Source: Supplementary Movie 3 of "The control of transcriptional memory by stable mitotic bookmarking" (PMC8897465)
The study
The authors use early Drosophila embryos, whose nuclei divide rapidly and in synchrony, to ask how gene activity is handled across mitosis and whether the DNA-binding protein GAF plays a part. One gene they follow is scylla, which carries 24 MS2 repeats inserted in its 3'UTR by CRISPR.

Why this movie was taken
It is the wild-type recording of scylla on the ventral side (a separate movie covers the dorsal side). The embryo carries one tagged scylla allele, MCP-eGFP and His2Av-mRFP. Red is histone, marking nuclei; green is MCP-eGFP, which binds the MS2 RNA and reports scylla transcription as spots. Single panel, labelled 'Ventral view', a maximum projection of confocal planes (21 planes, 0.5 µm apart). It is filmed from nuclear cycle 12 to the onset of gastrulation. The printed clock runs from 00:00:00 to 01:09:00, read as h:min:s. Methods give 5.45 s per stack, but the file's distinct frames suggest about 10 s. Scale bar 5 µm.

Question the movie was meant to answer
When, and in which nuclei, is scylla transcribed on the ventral side over successive nuclear cycles?

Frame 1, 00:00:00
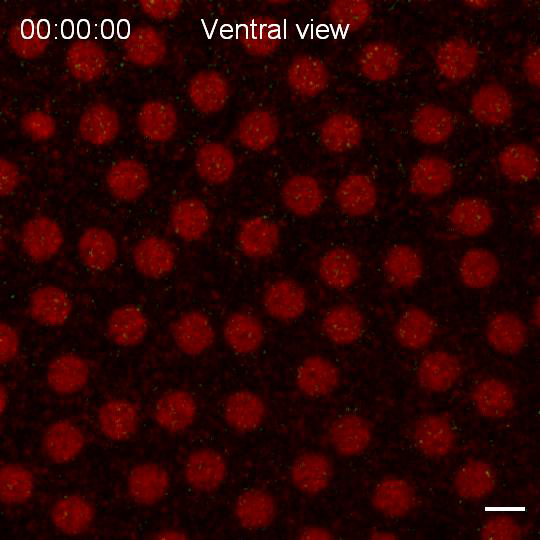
This is a syncytial Drosophila blastoderm, in which nuclei share one cytoplasm just beneath the egg surface and divide almost in unison. In these embryos, short S and M phases alternate without full gap phases, so each interphase gives a gene only minutes to be transcribed, and mitosis then halts transcription. Later, the cycle lengthens and membranes enclose the nuclei. On the ventral side, high nuclear Dorsal specifies the mesoderm, which folds inward at gastrulation.

His2Av-mRFP follows the chromatin, while MCP-eGFP binds MS2 loops in nascent scylla RNA. With a single tagged allele, an active nucleus should show one focus, or perhaps a close pair once the gene has replicated. The movie can therefore show when each nucleus switches scylla on, and whether it does so again after division.

The nuclei are now in interphase, probably of cycle 12: they are round, well separated and about 5 µm across, with histone spread throughout and no condensed chromosomes. One smaller, brighter nucleus may be lagging, abnormal or leaving the surface layer. No nucleus has a convincing scylla focus; the faint MCP-eGFP specks are multiple and also lie in the cytoplasm, so they are probably unbound protein and detector noise. Scylla is silent here, or below detection.

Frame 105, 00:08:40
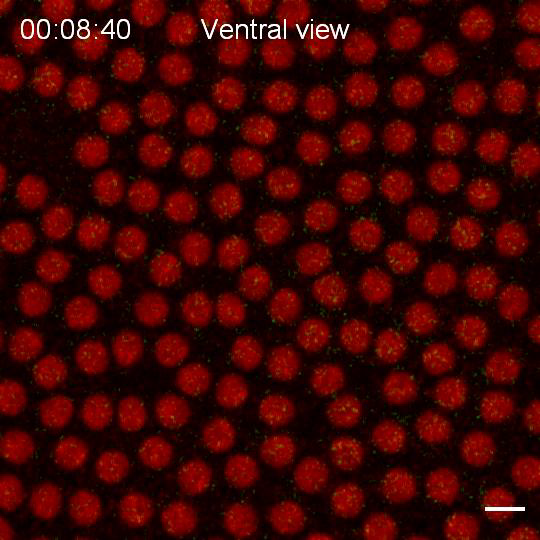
The nuclei have completed one nearly synchronous mitosis and entered what is probably cycle 13. Histone-marked chromatin condensed into clumped chromosomes by 01:20, lay in compact metaphase figures by 03:00, and had separated into daughter sets by 04:20. The daughters then rounded up and swelled as their chromatin decondensed, roughly doubling nuclear density while remaining slightly smaller than their parents. Cdk1–cyclin B probably drove this cycle, and its decline at anaphase would let nuclear envelopes re-form and import resume.

The small, bright nucleus did not condense with its neighbours; it faded and vanished by 04:20, leaving a gap. This favours an abnormal nucleus sinking from the cortex, as damaged nuclei do in other fly embryos, over one merely lagging.

Scylla still shows no convincing single focus. The scattered MCP-eGFP specks within nuclei are more likely unbound protein re-imported after mitosis, so several minutes into interphase any transcription remains below detection.

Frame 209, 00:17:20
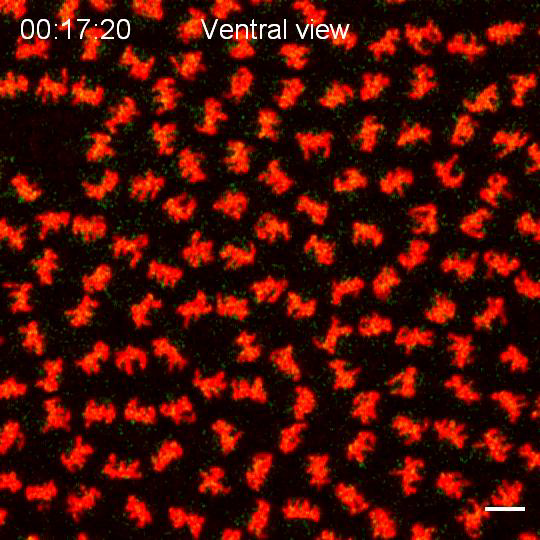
A minority of nuclei, almost all in the upper two-thirds of the field, switch on scylla late in this probable cycle 13, and mitosis then silences it. The nuclei first swelled through interphase, as expected with import and DNA replication. A few carry a compact MCP-eGFP focus by 12:30, roughly one in ten by 14:20 and about one in four by 15:00, many at the nuclear rim. At that peak about a third of nuclei in the upper and middle thirds are active, but only two of nearly fifty in the lower third. This suggests a positional input, such as a graded activator, rather than chance alone. The foci are usually single, as expected for one tagged allele. Because the MS2 repeats lie in the 3'UTR, polymerases probably started somewhat earlier, so a short interphase may end before most nuclei produce a visible signal.

Histone texture was already coarsening at 14:20, so foci peak as condensation begins. By 16:00 chromosomes had condensed and few weak foci remained; now chromatin forms irregular prometaphase-to-metaphase figures with none convincing. Rising Cdk1 activity probably blocks initiation and helps strip polymerases and unfinished RNA from the gene. Diffuse MCP-eGFP signal triples over the condensing chromatin from 14:30 to 15:20 and stays strongest there, with a smaller rise in the cytoplasm. Unbound protein therefore disperses only partly, and this brighter background could hide weak foci.

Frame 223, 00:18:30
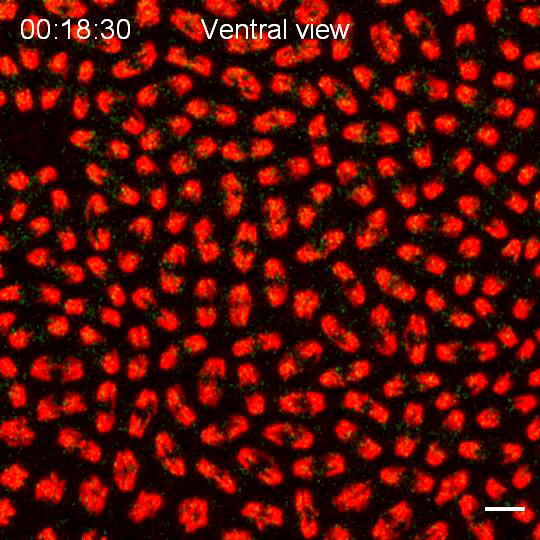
The nuclei pass from metaphase into anaphase, committing the sister chromatids to separate into what are probably cycle 14 nuclei. The chromosomes barely changed until 17:40. By 18:00 the first sister sets were parting near both the left and right sides, and by 18:20 most nuclei there had split while central ones were only starting. Now nearly all have paired daughter sets, some still joined by trailing chromatin arms, and nuclei at the lower left are the last to split. Anaphase thus sweeps inward within about 30 seconds. Known waves of Cdk1 activity in the shared cytoplasm stagger mitosis this way; here, each nucleus probably triggers APC/C-driven separase activation and cohesin cleavage in turn.

Scylla remains silent, with no convincing focus on any chromosome set. Faint MCP-eGFP specks lie over and between many sister sets, so unbound protein probably lingers in the spindle region, where fly embryos keep membrane remnants.

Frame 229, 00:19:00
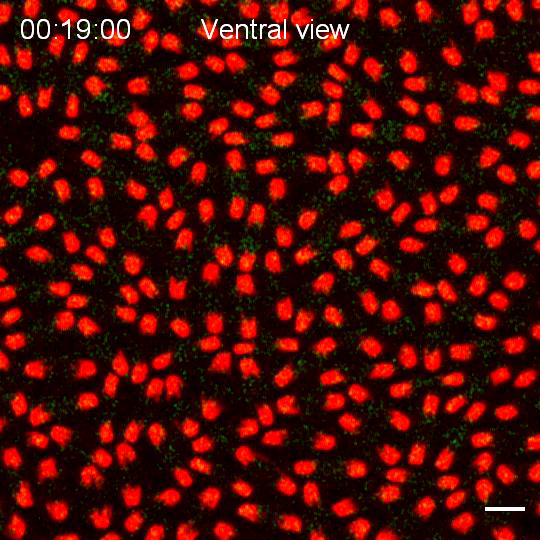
The nuclei finish separating their chromosomes and enter late anaphase or early telophase, so each probable cycle 13 nucleus now has two daughter genomes. The laggards at the lower left, still unsplit at 18:30, parted by 18:50, completing the wave. In one typical pair, the sisters moved from about 4 to 6.5 µm apart, slowing in the last 10 seconds. Such elongation is probably anaphase B, in which, in fly embryos, kinesin-5 slides the midzone microtubules apart as poleward depolymerization wanes. The trailing arms have mostly been drawn in, leaving compact blocks, although one faint chromatin thread still appears to link a pair near the lower centre, perhaps a late-resolving sister.

The chromatin remains dense and unswollen, so nuclear import has probably not resumed appreciably, and scylla shows no convincing focus. Diffuse MCP-eGFP patches persist midway between many sisters, supporting retention of unbound protein in the spindle midzone.

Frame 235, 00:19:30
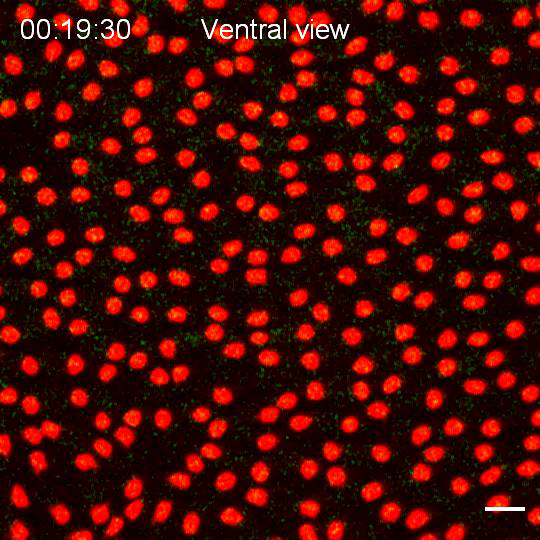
The nuclei move through telophase, turning their separated chromosomes back into compact daughter nuclei. The blocky chromatin has become smooth ovals as most trailing arms were gathered in, with loss of Cdk1 phosphorylation probably letting envelopes re-form. Nuclei at the lower left, the last to split, kept irregular or pointed outlines longest, so they carry their anaphase delay forward. The chromatin thread near the lower centre is no longer visible, favouring a late-resolving sister over a lasting bridge.

The whole nuclear layer also deforms. Nuclei on the right move outward roughly 5–6 µm in these 30 seconds, central ones about 2 µm the same way, and those on the left only about 0.5 µm in the opposite direction, so the layer stretches along this axis. Lower nuclei meanwhile move up by about 2 µm while upper ones barely move, so it begins to narrow across it. This graded movement argues against simple stage drift. Cytoplasmic flow and elongating spindles probably drive it, as in the post-mitotic "yo-yo" movements of other fly embryos.

MCP-eGFP patches between sisters fade into scattered specks, consistent with midzone dispersal. The chromatin remains small and dense, and scylla shows no convincing focus.

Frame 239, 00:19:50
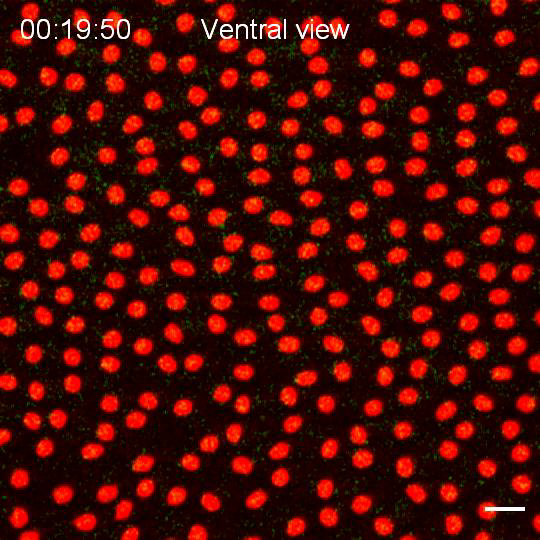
The daughter nuclei finish telophase and begin rounding up. Most are now smooth ovals or near-circles, but several near the lower left edge, which divided last, remain tapered, so some of their delay persists. The chromatin is slightly more mottled but no larger, so any decondensation and nuclear import are only beginning.

The layer keeps flowing, now narrowing across one axis as strongly as it stretches along the other. Nuclei on the right move outward about 3–3.5 µm and central ones about 2 µm, while those on the left stay almost in place; upper nuclei move down about 1.5 µm and lower nuclei up about 2.5 µm. Stretch along one axis and narrowing along the other nearly cancel, so crowding changes little. This pattern further rules out simple drift and suggests a nearly incompressible cortical flow carrying the nuclei, probably driven by microtubules or actomyosin, which this movie does not label.

MCP-eGFP appears only as scattered or multiple specks, with no convincing focus, so scylla transcription has not visibly resumed.

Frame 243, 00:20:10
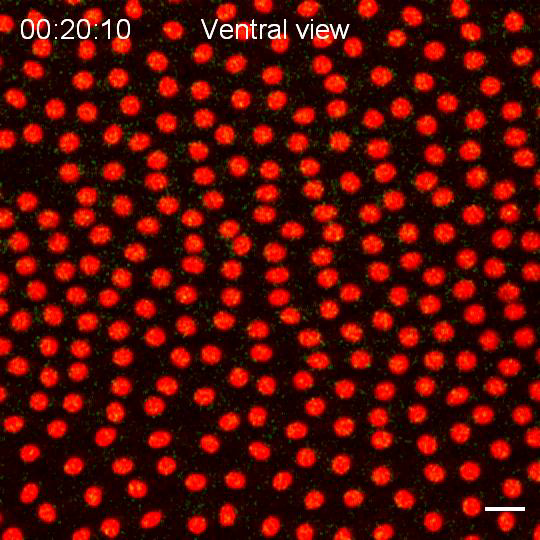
The daughter nuclei leave telophase and begin interphase of probable cycle 14. Nearly all are now round, though several late dividers at the lower left stay oval, and their histone-marked chromatin is grainier and about 5% wider, so decondensation and nuclear import probably have begun.

The nuclear layer now changes its flow. Nuclei on the right slow from about 1 to 0.5 µm per ten seconds, while those on the left, nearly still before, follow them by about 1.5 µm. Upper and lower nuclei kept converging, each by about 2–2.5 µm, so lengthwise stretch no longer offsets the narrowing and nuclei crowd closer together. The near-incompressible flow of the last note was therefore short-lived. This may be the return stroke of the yo-yo movement, with elastic recoil of the cortical actin network as a likely driver, though nuclei could also be rising into view.

More MCP-eGFP specks overlie nuclei, consistent with re-import, but they are multiple and weak, so scylla has not visibly restarted.

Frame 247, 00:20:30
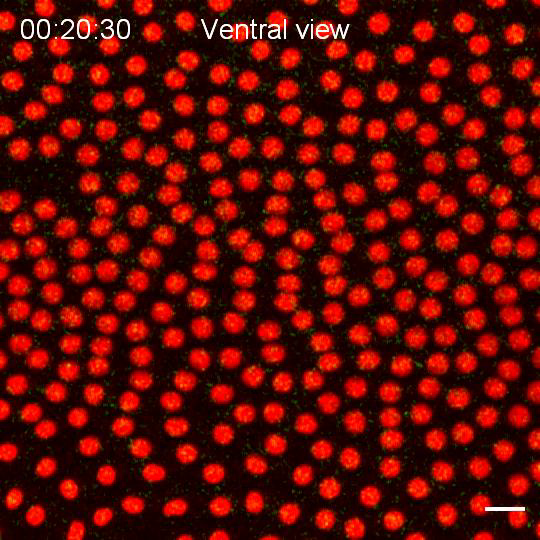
The daughter nuclei expand further into early interphase of probable cycle 14. Histone-marked chromatin has widened from about 2.5 to 2.6 µm and become more mottled, consistent with envelope-enclosed nuclei importing protein and decondensing. Several nuclei near the lower left edge remain smaller, smoother and more oval than the rest. They lie in the region that split last, so the anaphase delay still shows as slower nuclear recovery.

The return flow strengthens. Nuclei on the left move steadily by about 2 µm toward the right side, where nuclei mostly shift less than 1 µm. Upper nuclei still descend by 1–2 µm and lower ones rise by roughly 1–3 µm, most at the lower left. The layer now compacts along both axes, supporting recoil, probably of cortical actin, over uniform drift.

MCP-eGFP specks over nuclei remain weak, multiple and changeable, with no lasting focus. Any scylla transcription is still below detection, and polymerases would also have to reach the 3′ MS2 repeats before producing a signal.

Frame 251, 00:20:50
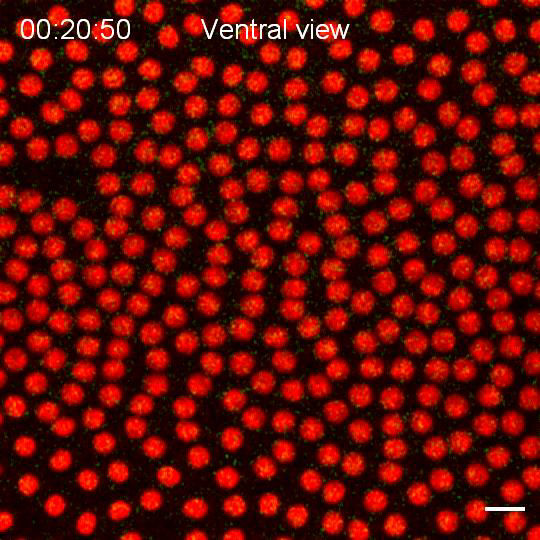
The daughter nuclei keep rebuilding in early interphase of probable cycle 14, while the layer's recoil spreads across the whole field. Nuclei widen slightly, to about 2.7 µm, and their histone signal becomes dimmer and more mottled, as expected if continuing import and decondensation spread the chromatin through a larger volume. The late dividers near the lower left edge have become rounder but remain slightly smaller, denser and smoother, so their lag persists.

Nuclei on the left again move inward by about 2 µm, and those on the far right now reverse to meet them, by up to about 1 µm. Upper nuclei nearly stop descending, except toward the left, and central and lower-right nuclei shift downward by about 0.5–1 µm; only the lower left still rises clearly. The compaction along both axes noted at 20:30 is therefore giving way, over much of the field, to shortening along the formerly stretched axis. This fits elastic return, probably cortical.

MCP-eGFP specks over nuclei remain multiple and transient, so scylla has not visibly restarted.

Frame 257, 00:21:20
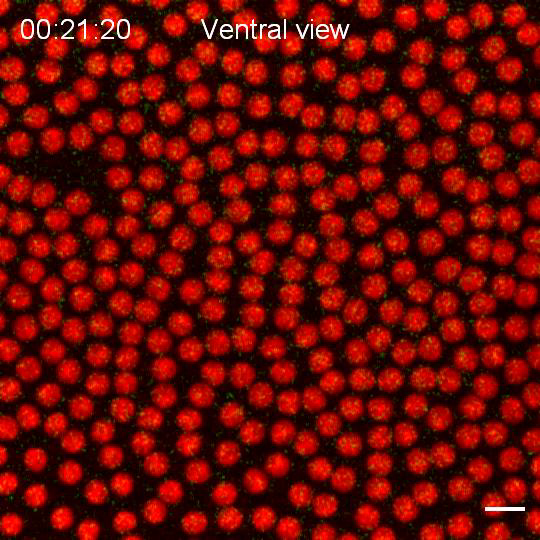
The nuclear layer now undergoes the reverse of its earlier post-mitotic deformation, shortening along the axis that had been stretched and lengthening across it. Nuclei on the left and right converge by about 1–2 µm from each side. Upper nuclei, which had almost stopped, now move outward by about 1–1.7 µm, and lower nuclei by about 1.5 µm the opposite way, including the lower-left group that was still rising at 20:50. Central nuclei barely move. The two strains nearly cancel, so crowding changes little: the compaction at 20:30 was brief, and a continued rise of nuclei into view explains this less well than an elastic cortical return, probably actin-based.

Within it, the nuclei keep swelling, from about 2.7 to 2.8 µm, and their histone signal dims, consistent with continued import and decondensation. The late dividers at the lower left also enlarge and become mottled, narrowing their lag.

MCP-eGFP specks remain small, multiple and unstable, so scylla has no convincing focus yet.

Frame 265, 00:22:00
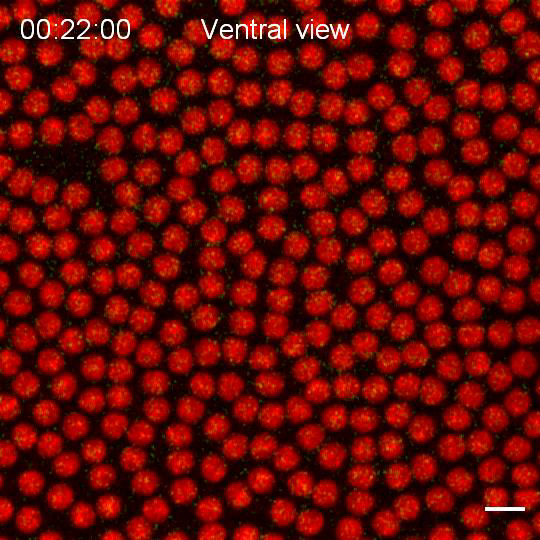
The nuclear layer's return movement begins to run down along one axis but continues along the other. Nuclei on the right travel inward about 2 µm, mostly before 21:40, while those on the left barely move inward. Upper nuclei still move outward by roughly 1–2 µm, and lower ones move the opposite way by about 1–3 µm, most at the lower left, slowing only toward 22:00. Lengthening across the former stretch axis now exceeds shortening along it, so nuclei spread slightly apart, and the near-cancellation noted at 21:20 was brief. Fading inward motion fits an elastic cortical recoil, probably actin-based, losing stored strain, although neither cortex nor force is labelled.

The nuclei still swell, from about 2.8 to 3.0 µm, as their histone signal dims and mottles, consistent with ongoing import and decondensation in probable cycle 14. Lower-left late dividers remain only slightly smaller.

MCP-eGFP specks within nuclei are multiple, and the occasional brighter one does not persist, so scylla has not visibly restarted.

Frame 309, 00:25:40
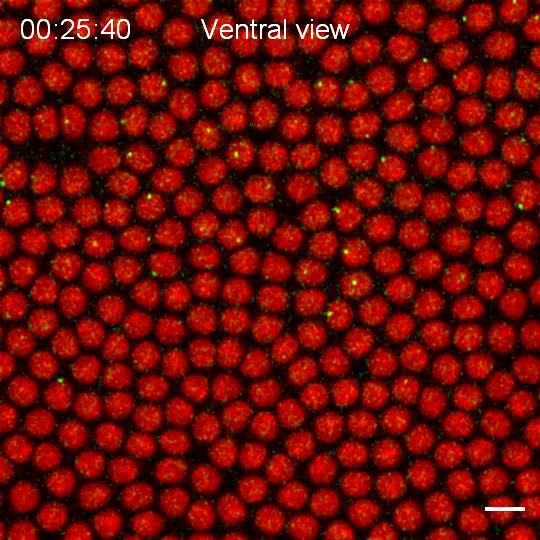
The nuclei now restart scylla in cycle 14, but only in a minority and not in unison. Convincing MCP-eGFP foci first appear at 23:40, about 5.5 minutes after anaphase, in a few nuclei. They increase through 24:20 and 25:00 to roughly 30 now, about one in ten. Several persist for 40–80 seconds while brightening or fading, unlike the earlier flickering specks, as expected if polymerases load in bursts.

Nearly all active nuclei lie in the upper two-thirds of the field, the same region that fired in cycle 13; only about two of a hundred lower-third nuclei are active. Division lag of only seconds explains this poorly, so a positional input acting in both cycles is likely. Many foci sit at the nuclear rim.

Reactivation comes sooner after mitosis than in cycle 13, where foci took over eight minutes. This could reflect transcriptional memory or rising activator levels. Parentage has not been traced, and because active mothers and active daughters share a region, position alone could mimic memory. Meanwhile the layer's movement stops by about 22:30, and the nuclei swell from about 3.0 to 3.3 µm, so import and decondensation probably continue as transcription resumes.

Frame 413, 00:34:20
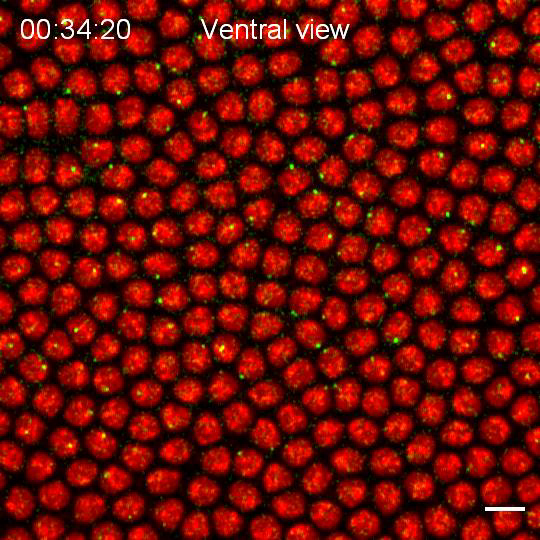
The nuclei now recruit scylla much more widely, but each uses the gene intermittently. MCP-eGFP foci multiply from about one in ten nuclei at 25:40 to slightly over a third around 31:20–33:00, reaching nearly half of the upper and middle thirds and spreading several minutes later into the lower field. Different nuclei light up at different times, so almost every nucleus in the upper two-thirds eventually fires. At 34:20 still nearly a third are active: the upper field has begun to thin while the middle holds. Several nuclei beside the gap in the layer hold a focus for minutes, then lose it while others light up, consistent with polymerases loading in asynchronous bursts on one tagged allele. The upper–lower difference noted at 25:40 was therefore partly a delay, although the lowest rows remain sparse; activator level or chromatin opening may set this timing.

Nuclear width barely changes, so rapid swelling has ended. Histone gathers into coarser, brighter patches without forming chromosomes, which favours heterochromatin assembly, known in cycle 14, over approaching mitosis. The longer interphase lets transcription continue past the point when cycle 13 stopped it. Neighbouring nuclei elongate toward the gap and narrow it, probably filling a place left by a lost nucleus.

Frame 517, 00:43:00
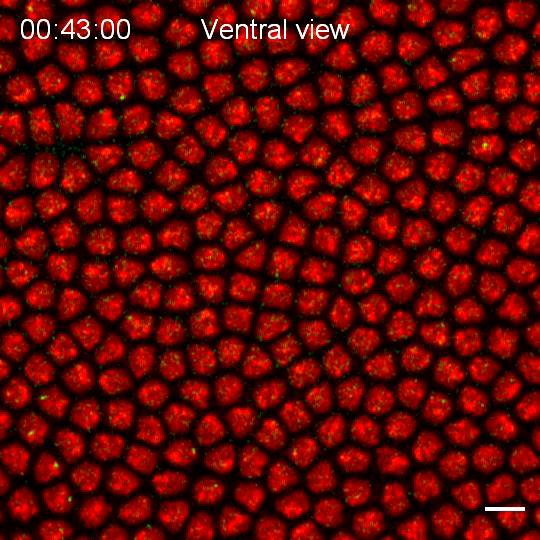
The ventral nuclei now largely shut scylla down within interphase, without mitosis to silence it. MCP-eGFP foci remain common at 35:40, thin out clearly by 37:20, and are sparse from about 40:00; by 43:00 only a handful of nuclei keep a convincing focus, most at the lower left. The shutdown roughly follows the order of activation: the upper field, first on, thins first, and by 40:00 the late-starting lower field holds about half of the remaining foci. One nucleus near the upper centre apparently fires at 38:40, dims and fires again at 41:40, so bursting persists but becomes rarer. Widespread transcription thus lasted only about ten minutes, a brief pulse within the long cycle 14.

Falling activator activity or rising repression probably reduces initiation. Snail, a known ventral repressor, is one candidate, but in the companion dorsal recording the same allele also falls from about 60 foci to about 10 during cycle 14, so a ventral-only repressor is not needed. Background MCP-eGFP dims from about 40:40, so bleaching or loci sinking below the stack could hide weak late foci, but most of the decline precedes it.

The nuclei meanwhile change from round to angular or tapered, and their histone patches stay coarse without forming chromosomes. Cytoskeletal and membrane remodelling during cellularization probably reshapes them, though membranes are unlabelled.

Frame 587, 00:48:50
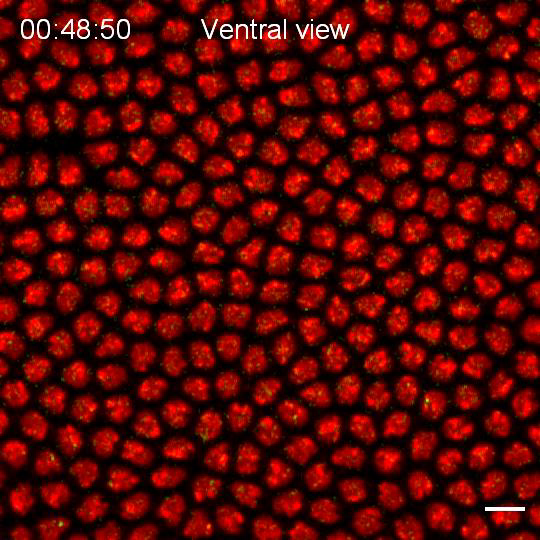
The nuclei now become slightly slimmer while scylla stays almost silent across the ventral field. Their width falls only from about 3.35 to 3.2 µm, and neighbours keep their places, so the spaces between them widen a little without nuclei being lost. In cycle 14 embryos, microtubule-dependent elongation turns nuclei into columns perpendicular to the surface during cellularization; that may narrow them here, although this projection cannot show their length, and nuclei sinking partly out of the stack could contribute. Histone patches look sharper, as continuing heterochromatin assembly would predict, but overall histone and MCP-eGFP signals both dim from about 48:00, so depth or detection is also changing.

Only a few nuclei fire at any moment, mostly in the lower field. A lower-left nucleus keeps its MCP-eGFP focus from 43:00 to 44:00, one near the left edge shows a focus at 47:00, and foci appear among lower-right nuclei at 46:00 and, intermittently, from 48:10 to 48:50. These look like residual bursts in the region that started and stopped latest, rather than renewed widespread activation. Surviving foci argue against complete loss of detection, though weaker ones could be missed.

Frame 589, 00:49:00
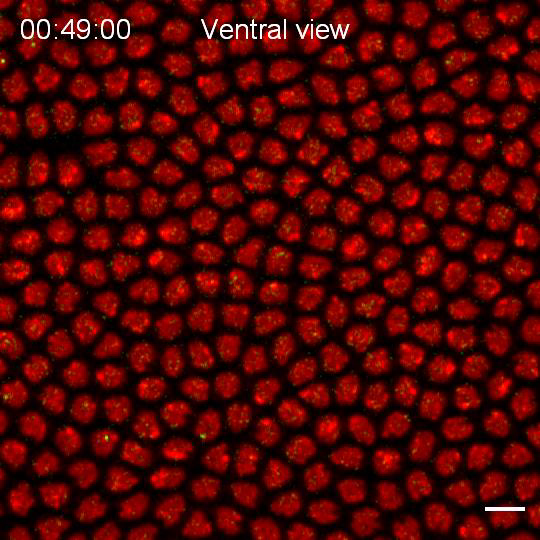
The ventral nuclei stay in late cycle 14 with scylla largely off, and over these ten seconds only the identity of the few active-looking nuclei changes. The lower-right nucleus loses the MCP-eGFP focus it showed at 48:50, and one near the lower-left edge loses a focus it had held for about 40 seconds. Meanwhile a lower-left nucleus gains a compact focus, and a nucleus at lower centre-left brightens an existing rim signal.

Because the MS2 repeats lie in the 3′UTR, each transcript is probably visible only briefly before release, so isolated polymerases could give short-lived foci. The lower-right site had already brightened, faded and brightened again within the previous minute, which fits sparse repeated initiation at one locus. Even so, ten seconds is fast for a bright focus to clear, and a locus leaving the stack is as plausible. Histone and MCP-eGFP signals also keep dimming together in most nuclei while these hold their positions, which suggests a change in focus or detection rather than chromatin loosening, and makes faint foci harder to trust.

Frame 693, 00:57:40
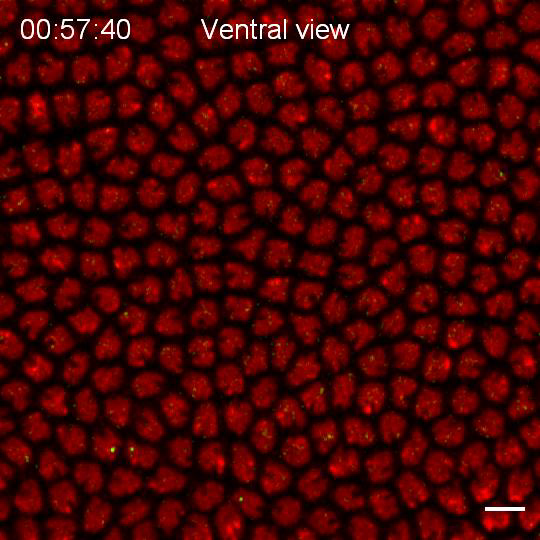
The ventral nuclei remain in late cycle 14 and become indented, while scylla stays almost silent. Notches appear in some angular nuclei by about 51:00 and spread to many by 53:20, some turning kidney-shaped by 56:20–57:40. In other fly embryos, Lamin and Kugelkern expand and wrinkle the nuclear envelope as microtubules help elongate nuclei during cellularization, a likely cause here; histone-poor nucleoli near the rim could also contribute. The nuclei are no longer slimming: they look as wide as at 49:00 or slightly wider.

Bright histone patches fade until 56:20, then partly return toward the edges and lower right. Chromatin is unlikely to reverse this way, so a depth or detection change is probable, which also weakens reading the earlier patches purely as heterochromatin assembly.

The rare MCP-eGFP foci fall mostly in the lower field; at 57:40 two lower-left neighbours and one nucleus below them carry the clearest. These look like residual bursts in the region that activated last. Background MCP-eGFP within nuclei drops by more than half from 49:00, so weak foci may now be missed. The long gap on the left narrows without the organized inward movement expected of a ventral furrow, so gastrulation is not yet visible.

